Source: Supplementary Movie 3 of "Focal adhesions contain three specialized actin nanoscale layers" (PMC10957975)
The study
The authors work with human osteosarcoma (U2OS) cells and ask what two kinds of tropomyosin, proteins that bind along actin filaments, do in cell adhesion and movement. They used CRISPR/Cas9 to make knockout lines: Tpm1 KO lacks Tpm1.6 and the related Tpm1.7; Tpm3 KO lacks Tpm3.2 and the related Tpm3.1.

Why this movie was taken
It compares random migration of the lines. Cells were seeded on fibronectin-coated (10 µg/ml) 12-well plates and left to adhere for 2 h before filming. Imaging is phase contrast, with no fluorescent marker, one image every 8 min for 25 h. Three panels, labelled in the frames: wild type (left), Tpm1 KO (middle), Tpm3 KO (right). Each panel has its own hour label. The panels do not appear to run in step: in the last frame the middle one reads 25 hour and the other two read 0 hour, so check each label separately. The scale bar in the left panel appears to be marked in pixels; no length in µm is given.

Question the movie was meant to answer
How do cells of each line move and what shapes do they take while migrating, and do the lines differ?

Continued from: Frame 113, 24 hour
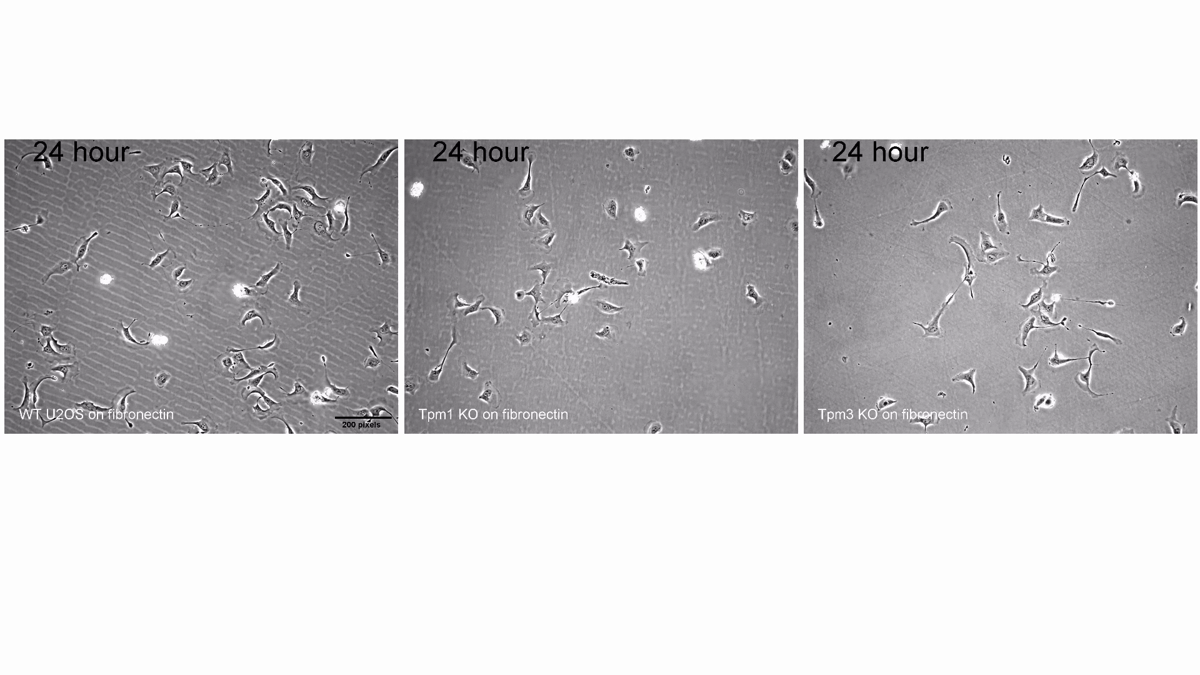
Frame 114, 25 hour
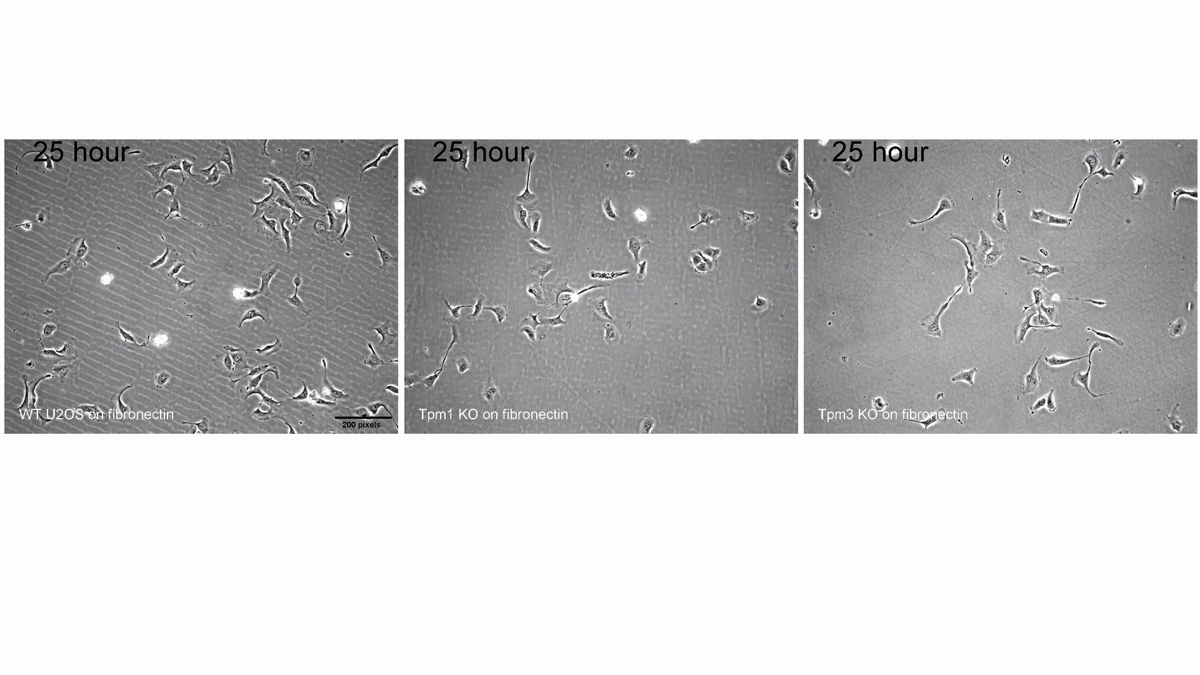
Mitotic exit is the clearest change this hour: daughter cells flatten and re-form their attachments in both knockouts. In Tpm1 KO, the bright ball on the right gives way to what look like two daughters pressed together against their older neighbour, and the left-edge ball dims into a paired body. In Tpm3 KO, the two bodies at the lower edge lose their halo and flatten into two adjoining cells, so cells lacking Tpm3.1/3.2 can respread after dividing. One Tpm1 KO ball and several wild-type balls stay bright; the long-lived wild-type ones are more consistent with arrested or dying cells.

Tails still tell a mixed story. The upper and lower-left Tpm1 KO cells keep theirs, the upper one behind a broadening front. In Tpm3 KO, the straight process thins as its bulbous end shrinks, while the beaded-thread cell stays extended. By 25 hour every line has both stretched and released cells, so a line difference in tail lifetime, speed or persistence would need tracking.

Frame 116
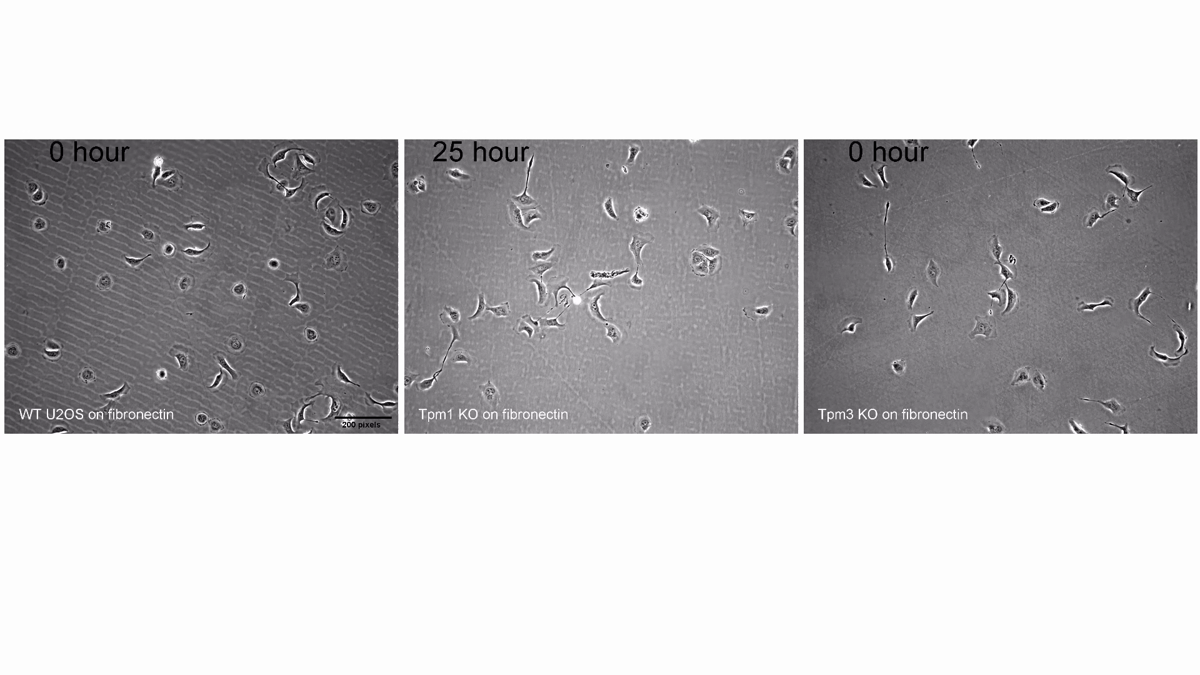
Only the Tpm1 KO cells move forward in time here. The wild-type and Tpm3 KO panels have restarted at 0 hour, so their sudden rounder or sparser look is not cells reversing their spreading.

In Tpm1 KO, mitotic exit probably continues. The lone bright ball dims to a granular, still rounded body, as expected if cortical tension falls and the cell begins to re-adhere, though no daughters are resolved. The cells pressed together on the right spread flatter, supporting my division reading. Another small bright ball remains beside the debris rod. The upper and lower-left cells keep their long tails, so rear adhesions can still hold without Tpm1.6/1.7.

The restart also allows a start-to-end comparison. Wild-type cells went from many unpolarised discs to mostly spindles, crescents and polygons. Tpm3 KO cells already included one with a long thread at 0 hour, and more were stretched by 25 hour. Whether tails last longer in that line still needs tracking.

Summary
U2OS cells crawl by pushing out a lamellipodium, gripping fibronectin through integrin adhesions, contracting actomyosin and releasing the rear. Phase contrast shows the resulting shapes but not the tropomyosins, adhesions or forces, and the frames shown are about half an hour apart. At 0 hour many wild-type cells were unpolarised discs, whereas crescents and elongated cells were already present in all lines. By 4–5 hours most cells were polarised and moving, some convex side first. They then alternated between stretching, when the two ends pulled apart or one end held, and retraction, sometimes within half an hour. In Tpm3 KO, a two-ended cell and a long-thread cell let go by 3 hours, a central cell drew out a stalk by 7 hours, and other threads lasted much longer: one from about 5 to 16 hours, and one from 7 hours that was still partly there at 25. One long tail apparently broke at about 15 hours. Wild-type and Tpm1 KO cells also formed and lost tails. Cells rounded, divided and respread in every line, with clear divisions in Tpm3 KO by 10 hours and in wild type and Tpm1 KO by 15 hours.

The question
The movie answers this partly. All three lines polarise, migrate, divide and retract tails, so neither tropomyosin pair is strictly required for these steps. Wild-type cells go from discs to crescents and spindles (0 and 5 hours). Tpm1 KO cells range from compact polygons to arcs and tailed cells (5, 14 and 20 hours). Tpm3 KO cells most strikingly show long, thin, often beaded processes (14 and 20 hours), which suggests slower or less complete rear release. Among the long tails I followed, Tpm3 KO ones lasted about 11 and up to 18 hours, Tpm1 KO ones about 5–8 hours, but one wild-type crescent also kept its tail for about 11 hours; these are picked examples, not a count. Rough tracking of isolated, compact cells (about 40 short tracks per line) gave Tpm1 KO cells roughly twice the 2-hour displacement of wild type, with Tpm3 KO close to wild type. Stretched and touching cells were left out and some debris may be included, so this is only a hint. One field per line is shown, and the wells differ in surface texture and crowding. The final frame is not synchronised, so only Tpm1 KO can be read there at 25 hours.

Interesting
1. The longest Tpm3 KO thread was not a tail with a fixed foot. Its far end moved outward from 7 to 15 hours while the body went the other way, then was drawn back, whereas the main bead stayed almost in place from about 15 to 21 hours. Two motile ends may pull a process so thin that it loses actin support and beads, with scattered adhesions holding it. I am fairly sure of the movements but unsure of the cause. Image actin, paxillin and membrane together, cut threads by laser, and re-express Tpm3.1 or Tpm3.2.

2. Unpolarised discs look commoner in wild type than in either knockout at 0 hour. Losing either pair might speed symmetry breaking, but seeding or plate differences could explain it, and a rough outline measure of isolated cells hardly separates the lines in the first hours. My confidence is low. Film from attachment in replicate wells and score time to polarisation.

3. Rounded cells have different fates. Many give two respreading daughters, in every line. One wild-type ball stayed bright from 8 to about 19 hours and then apparently flattened, and others never did. Those may be arrested, loosely attached or dying cells. I am sure that division occurs, less so about the long-lived balls. Use a histone marker with a death dye, and time mitosis and respreading in each line.

